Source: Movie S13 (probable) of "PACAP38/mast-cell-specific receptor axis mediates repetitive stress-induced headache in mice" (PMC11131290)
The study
The authors use repetitive restraint stress or injection of the neuropeptide PACAP38 into the dura of male mice, wild-type or lacking the mast-cell receptor MrgprB2, and test headache-like behaviour and the activity of trigeminal ganglion (TG) sensory neurons.

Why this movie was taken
It shows the exposed, intact TG of a live, anaesthetised Pirt-GCaMP3 mouse. Almost all primary sensory neurons express the calcium sensor GCaMP3 (green, brighter when calcium rises). Single panel, 5x objective. By file order it is probably a wild-type mouse given a vehicle dural injection, with a 0.4 g von Frey filament applied to the face after four baseline imaging cycles. This is unsure: other movies in the set show spontaneous activity or capsaicin, and stressed, PACAP38-injected or MrgprB2-deficient mice. The paper gives about 4.5 to 8.79 s per frame, ten frames per cycle, over 0 to 100 µm depth; how this maps onto the 200 movie frames is not stated. No clock or scale bar.

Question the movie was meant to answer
Do TG neurons change in calcium signal during the recording, and if so how many, where and when?

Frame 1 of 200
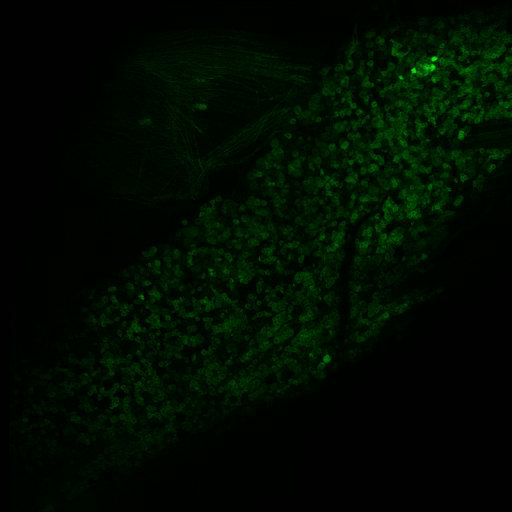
The trigeminal ganglion houses the cell bodies of the sensory neurons that serve the face and the dura. Each is pseudounipolar: one branch reaches the periphery, the other the brainstem, and spikes arriving from the skin can also invade the soma, open voltage-gated calcium channels and brighten GCaMP3. Because somata have almost no synapses between them, activity should appear as separate cells lighting up according to where their endings lie, although satellite glia can couple neighbours, especially after injury or inflammation [PMC5696352, PMC8909456]. This is probably a recording of spontaneous activity: stimulated recordings from the same set run only 15 frames and carry a caption while the filament or capsaicin is applied, whereas this one is long and uncaptioned. The test is then which neurons fire without a stimulus, and how often.

At the start most of the many hundreds of visible neurons are near resting calcium, dim and often ring-like, because GCaMP3 is largely excluded from the nucleus. Axon bundles run among the somata and fan out beside the ganglion as faint fibres; the dark branching strip is probably a blood vessel. A small cluster of neurons near one end and a lone cell at the opposite margin are much brighter. They could be spontaneously firing, but a single frame cannot separate that from strong expression or calcium overload in surgically damaged cells. Transient brightening that decays would favour firing.

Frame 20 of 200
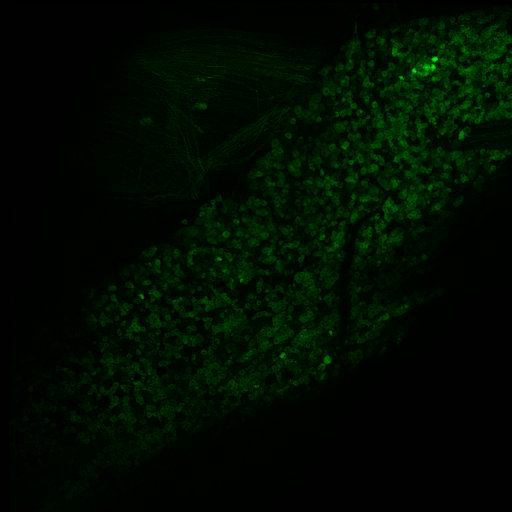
Most of the ganglion stays near resting calcium, but a minority of neurons already fire again and again. A soma near the margin, a few cell widths from the persistently bright lone cell, rises to two or three times its resting signal around frames 3, 6, 11, 16 and 20, and is back at rest between. A ring-shaped neuron at the vessel's fork does the same at 5, 8, 10, 12, 16 and 19. Rises that end within about one frame and return suggest separate spike bursts, with calcium entering through voltage-gated channels and being cleared between them. A smaller neighbour of the marginal soma peaks at frame 10 and instead fades slowly over about eight frames, so the two are not firmly coupled. At the rim of the bright cluster, another soma flares at frame 15 to more than twice its level and has decayed by 19, as a longer burst would.

At frame 19 the whole margin becomes sharper in one step, which is a focal change; these cells had fired before it, so focus does not explain them.

This scattered pattern reads as spontaneous firing. The lone cell and the core of the cluster show no comparable fast decay, which makes sustained high calcium or strong GCaMP3 expression more likely than brief firing, though continuous firing remains possible.

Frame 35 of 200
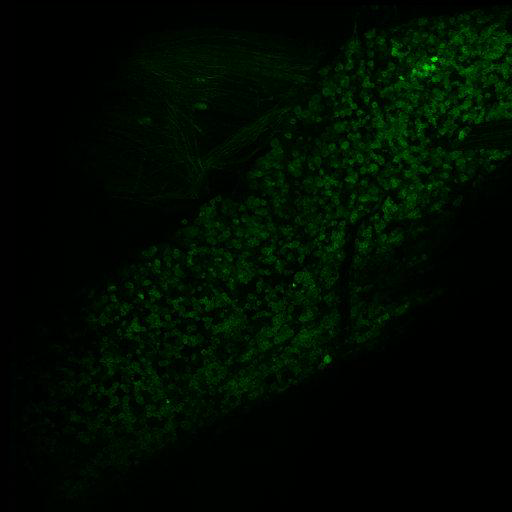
The ganglion remains mostly near resting calcium while scattered neurons fire separately. The repeatedly active neuron near the lone bright cell is at rest at frame 23, but fires again at 24 and 31, each time for about one frame. The ring-shaped neuron next to the dark vessel, bright at 27 and faded by 30, is the fork neuron active from the start; it also fires at 22, 31 and 34. Its dark nucleus and steady neighbours point to real cytoplasmic calcium rises.

Other cells join for a few frames and stop: one low in the soma field at 21–23, another near the bright cluster through most of 26–34. Of the small bright points at frame 35, one had been active at 25, 30 and 34, so it is a recurrent neuron rather than noise; the other, beside a rounded patch of somata, is new.

The dispersed, unsynchronised timing suggests spontaneous firing, and shows no spread between neighbours.

The bright cluster is no longer steady. Its outermost bright soma has lost roughly 40% of its excess signal since frame 20, and another member is also dimming, while the adjacent cells and surrounding tissue hold their level. That fits a slow calcium fall in individual cells, not a shift of focus. The lone cell still does not decay.

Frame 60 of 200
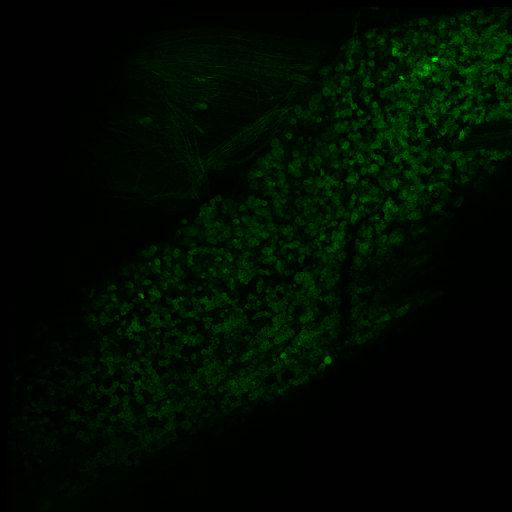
The ganglion still shows asynchronous activity, with individual somata raising calcium while most neighbours stay near rest. The neuron at the vessel's fork is the same one active before: its bright frame at 47 belongs to a train at 40, 44, 47 and 50, then 55 and 57. Another cell, deeper in the soma field, is bright at 43 and weaker by 47. The repeatedly active neuron near the lone bright cell is quiet or weak through the 40s, then fires at 55 and again at 60. Such brief rises fit spike-driven calcium entry followed by clearance.

Of two small points bright at frame 39, one keeps flickering until about 52, each time dropping back and returning. Repeated rises in the same place argue for a small active neuron and against noise. A soma toward the other edge flares only at 41, to about three times its resting signal.

Two members of the bright cluster have faded almost into their surroundings by about frame 45, and a third is fading by 60, while one close by stays sharp and bright. Because neighbours only a cell or two away do not change with them, falling calcium in those cells is more likely than a focal shift. The margin sharpens in steps at 37–38 and 51–52, which is focal. No spread between neighbours is evident.

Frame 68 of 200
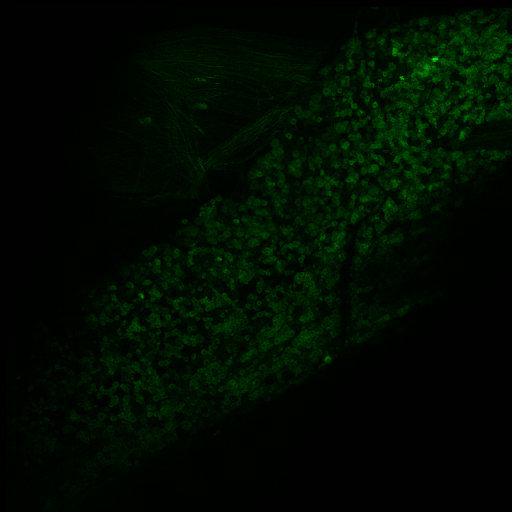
Firing stays sparse and unsynchronised, but the repeatedly active neuron near the lone bright cell now shows how brief its calcium rises can be. It is bright at frame 60, near background by 61, bright again at 62 and 67, slightly raised at 65, and at rest at 68. At several seconds per frame, if the published interval applies, each rise would be a short spike burst, with calcium cleared before the next image. The fork neuron fires on its own schedule, at 62 and 66. Whatever excites these cells, their neighbours do not follow.

Elsewhere, a small soma beside the rounded patch is bright at frame 64; it had flared in the same place at 10, so it is a recurrent neuron. Another nearby is bright at 63 and weaker at 64.

The lone cell becomes dimmer and more ring-like by frame 68. The tissue around it and along that margin dims over the same frames, so the margin is probably drifting out of focus; falling calcium in the cell need not be invoked. With no shared onset across a region, there is still no sign of coordinated recruitment.

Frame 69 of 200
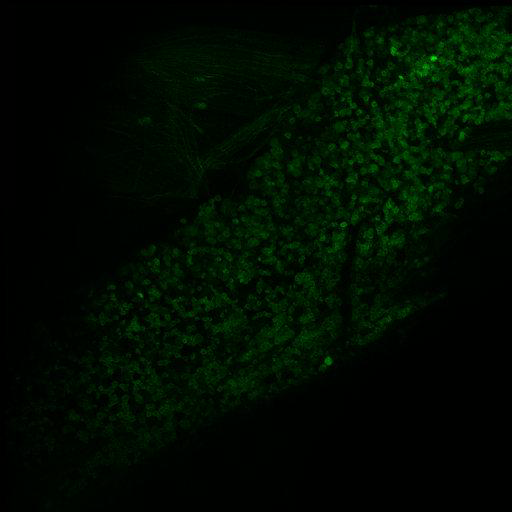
The ganglion shows no convincing collective calcium response here. Along the margin beyond the vessel, many somata and a fibre-like strip become clearer together within one frame. Synchronous recruitment could brighten a region, but previously hidden tissue appearing along with the cells, after several frames of gradual dimming, fits a drifted focus being restored. The same slow dimming and sudden recovery happened along this edge at 19, 38 and 51–52, and a comparable long recording of another ganglion jumps at similar spacing, so neither breathing nor touch is needed to explain it.

The lone marginal cell changes from a ring to a filled, brighter soma in the same step. Its dimming at frame 68 was therefore probably largely focal, and it can still be a cell with strong expression or sustained high calcium.

One neuron at the vessel's fork stands out as a bright ring above its neighbours. This is a real spike-driven calcium rise: it is the same cell that has fired every few frames since the start, most recently at 62 and 66, and those rises were independent of the focal steps.

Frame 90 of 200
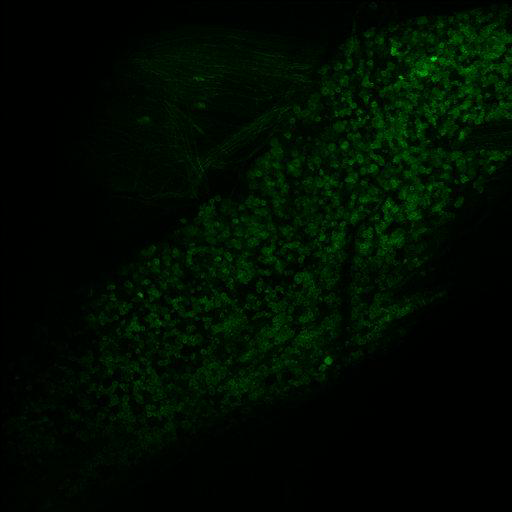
The ganglion remains mostly near resting calcium, while a small set of neurons keeps firing repeatedly, with no population response. The neuron at the vessel's fork has faded by 73 and is bright again at 75, 80 and 84, while nearby somata and the vessel edge stay about as sharp. That settles its signal as repeated spike-driven calcium rises. The repeatedly active neuron near the lone bright cell also continues, at 74–75 and 80. The two sometimes coincide but mostly do not, so a common drive is not shown.

Other cells are recurrent too. A soma near the bright cluster fires through 70–75 and again at 86 and 88, as it had in earlier bouts. A spot on the margin beyond the lone cell is bright at 70, 75–76, 80 and 84, and a neuron between the vessel and the free margin flares at 78. A neuron at the free margin, hidden until the focus was restored at 69, is bright at 70–75 and has decayed by about 80 while its neighbours stay sharp, which is slower than the one-frame bursts and suggests a longer train of spikes.

The lone cell stays bright and filled from 69 to 90, which supports a focal cause for its earlier dimming and either strong expression or sustained high calcium.

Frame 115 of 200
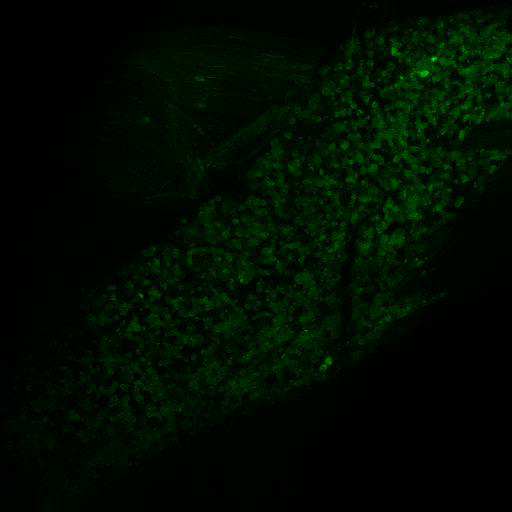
The ganglion now shows a slower kind of calcium change beside the usual brief ones. The soma touching the lone bright cell is only a dim outline at frame 90, climbs over several frames, stands out by 107 and stays bright through 115. A rise held this long suggests sustained or closely repeated firing, or slow calcium clearance. The margin is refocused at 106, which may add to the step, but the lone cell hardly changes, so focus alone is unlikely; spread from that cell is possible but not shown.

Other neurons still fire briefly. The repeatedly active one a few cell widths away is bright at 93, 98 and 110 and at rest at 103; the fork neuron fires at 95, 98, 101, 104, 108 and 112. Two small points deeper in the soma field are bright at 98 and again at 115, and each also fires alone or with different timing between, so they are real neurons. The free-margin neuron rises and decays over several frames around 110.

In the bright cluster, one soma becomes a compact, filled signal by 107 after brightening gradually, while a smaller neighbour slowly weakens. Opposite trends in adjacent cells cannot be one focal change. These events are scattered, with no common onset.

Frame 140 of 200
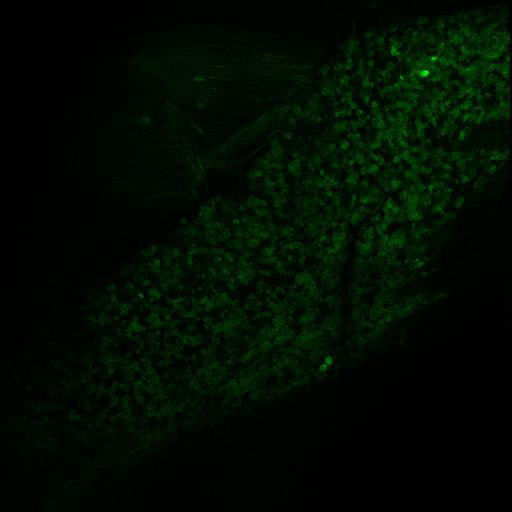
The ganglion keeps up uncoordinated activity, now sparser, and the slow calcium elevations outlast the brief ones. The soma touching the lone bright cell stays bright from 115 to 140. GCaMP3 normally decays within seconds after a burst, so one burst should have faded if the published interval applies. Repeated firing, continued calcium entry or failing clearance in a stressed cell fits better.

In the bright cluster, one soma brightens by about a third between 115 and 140 and becomes the brightest cell, while its smaller neighbour continues a slow decline. Rising calcium in the first is the likelier reading, since a focal change would not drive neighbours in opposite directions.

Brief activity continues in cells that have fired before. The fork neuron is bright at 122, 125 and 135, and the repeatedly active neuron near the lone cell only at 129. A neuron between the vessel and the free margin brightens at 132 and is inconspicuous at 127 and 136, a burst like those it gave at 78 and 92. The cell at 119 and the one active through 123–129 are also recurrent, so both are firm. Fewer neurons are active than in the first 50 frames, although resting brightness has not fallen, so firing itself has probably declined, perhaps as the exposed ganglion settles or anaesthesia deepens.

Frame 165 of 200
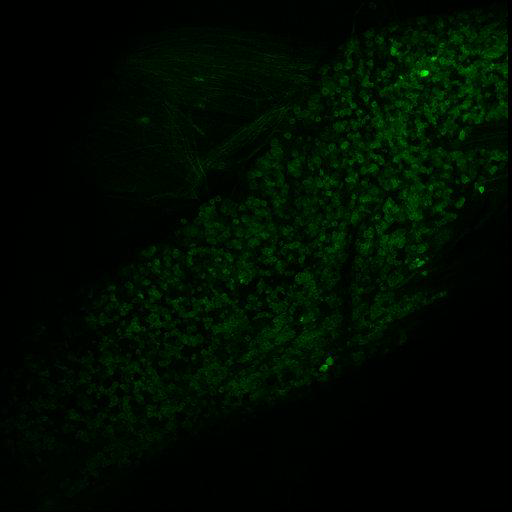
The ganglion briefly looks as if a region has become active together, but the cells differ in timing and part of the change is focal. A neuron on the free margin beyond the vessel lights up at 147. One frame later a cell between vessel and margin flares and a small group of somata farther along that margin brightens. At the same step the surrounding edge also sharpens, as it has at each refocus, so some of the group's jump is focal. The single-cell rises are real: the inner cell is bright for two frames and back near rest by 150 while its surroundings stay sharp, and the free-margin neuron decays by about 155, then climbs through 162–165 in a second slow burst, as it had around 70 and 110. The group instead stays raised and keeps slowly brightening through 165. Three different time courses argue against one locked response; the number of neurons starting to fire at 148 is no higher than at other moments.

Elsewhere, brief rises stay scattered: the fork neuron at 153, a cell near the bright cluster at 160–161, and two deeper points around 164–165. The lone cell and its touching neighbour remain bright, the neighbour still climbing, which again favours sustained calcium over a single burst.

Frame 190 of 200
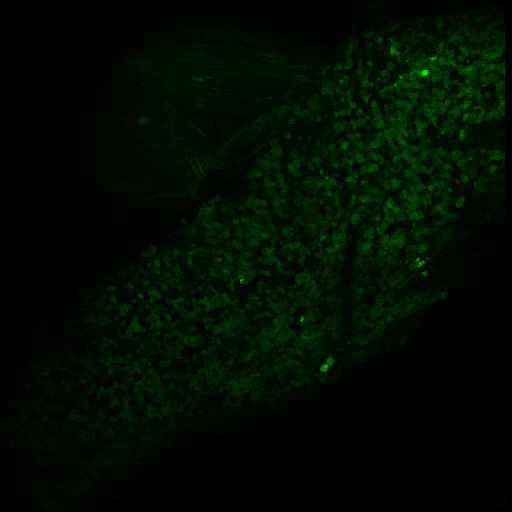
The ganglion stays near resting calcium, and the regional activity suggested at frame 148 does not grow into a shared response. The free-margin neuron that was bright at 165 is still fading at 169 and has settled by about 175, staying low through 190 while nearby somata hold steady. That fits one long burst ending and calcium being cleared. The group farther along the margin does the opposite and goes on brightening slowly, with fluctuations, so the two no longer change together and independent activity is favoured.

Two small points deep in the soma field, bright together at 165, are both bright at 190, but they do not follow one another between. One fires at 170, 180, 185 and 188–191 while the other is at rest until 189. Separate firing with an occasional overlap fits better than shared excitation or a depth shift.

Other brief rises come mostly from known recurrent neurons: the repeatedly active cell near the lone one, and another along the ganglion, at 182, and a cell near the bright cluster at 186–188. One between vessel and margin flickers at 166–169.

The lone cell and the brightest cluster cell persist, and the lone cell's neighbour keeps rising and is now the brighter of the two. That fits sustained calcium better than single bursts.

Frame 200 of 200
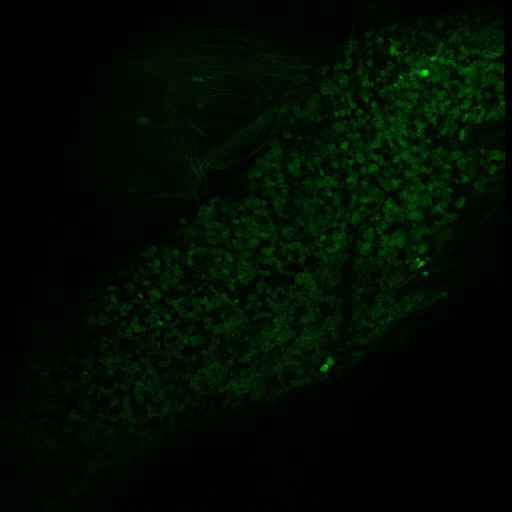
The ganglion ends as it began, with most neurons near resting calcium and a few acting alone. The two small points deep in the soma field, bright together at frame 190, have nearly returned to rest by 192, while nearby somata hold their sharpness. These are brief calcium rises rather than a depth shift; since each has also fired without the other, their overlap is probably coincidence. A small soma toward the dimmer end of the ganglion is bright at 192 and 193 and has faded by 195, one more bout in a cell that has fired repeatedly. The fork neuron is still firing, at 194 and 196.

The raised group along the free margin, the lone cell with its touching neighbour and the brightest cluster cell all persist, which fits sustained calcium or strong expression.

Across the movie, scattered neurons brighten at different times and no more in step than chance would give. Spontaneous firing is the best reading, also because stimulated recordings in this set are short and captioned and this one is neither. A touch-driven contribution cannot be formally excluded without the recording log, but nothing in the signal calls for one.

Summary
The trigeminal ganglion holds the cell bodies of sensory neurons serving the face and dura. Spikes that invade a soma open calcium channels and brighten GCaMP3, and clearance then dims it. Throughout frames 1–200 most neurons stayed near resting calcium, while a scattered minority fired, many of them repeatedly. A neuron at the vessel's fork gave about 42 rises lasting one frame or slightly more, typically 3–6 frames apart, and one near the lone bright marginal cell about 22. A free-margin neuron instead gave slow rises lasting several frames, around 70, 110, 147 and 164. Brief firing became rarer: fewer than half as many cells were active in the last 50 frames as in the first, without a fall in resting brightness.

Other changes were slow. In the bright cluster, two neurons faded by about 45 and a third by about 70, then another soma grew to dominate by 127–140. The soma touching the lone cell stood out by 107 and kept brightening to about 190, while the lone cell lost no more than about a tenth of its signal. A small free-margin group stepped up at 148 and rose on to 200. Sudden brightening along the margin (19, 38, 51–52, 69, 106, 148) was mainly focus being restored after drift. Frame intervals are uncertain, so I give no times in seconds.

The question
Yes, TG neurons change in calcium. About 60 sites show a clear brief rise, and about 34 of these fire in two or more separate bouts, among many hundreds of neurons. The exact number depends on the threshold, but the reverse change, a brief fall of the same size, occurs at only one site, which is focal. Active cells are spread through the ganglion and the whole movie, most densely in the first 50 frames. Their onsets coincide no more than chance. Sustained rises occur in the bright cluster, beside the lone cell and along the free margin.

The recording is most likely spontaneous activity, not the 0.4 g von Frey test: stimulated recordings in the set that could be compared have 15 frames and a caption at stimulus time, while this one has 200 and none, as do two others. One of those two shows the same ganglion as a captioned filament recording. The treatment and genotype remain unconfirmed, so the movie alone shows no treatment effect.

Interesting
1. Neurons differ in firing style. The fork neuron gives isolated, one-frame rises throughout; the free-margin neuron gives few, long ones. They may be different sensory classes or have different sources of excitation. The fork cell borders a probable vessel, and in nerve-injured sensory ganglia vessel movement can excite nearby neurons through Piezo2 [PMC12140901]. That the patterns differ is certain, the vessel link is a guess. Faster imaging with vessel labelling, and lidocaine on the peripheral nerve, would separate ganglion-born from incoming spikes.

2. Slow changes run in opposite directions in adjacent cells: cluster members fade while one fills in, and a soma climbs beside a nearly steady lone cell. Tonic firing, injury by exposure, or changing clearance could each do this; coupling through satellite glia or ATP is possible but rests on one pair. Lidocaine should lower firing-driven calcium, as it revealed the true calcium baseline of spontaneously active neurons in DRG [PMC11017743]; a death dye would test damage, and gap-junction or P2 blockers coupling.

3. Brief firing declines over the recording while slow elevations build up. Surgical irritation subsiding or anaesthesia deepening could quiet most cells. The decline is well supported here, the cause is not. A longer baseline before recording, with anaesthetic depth monitored, would test it, and would matter when such recordings are compared between groups.

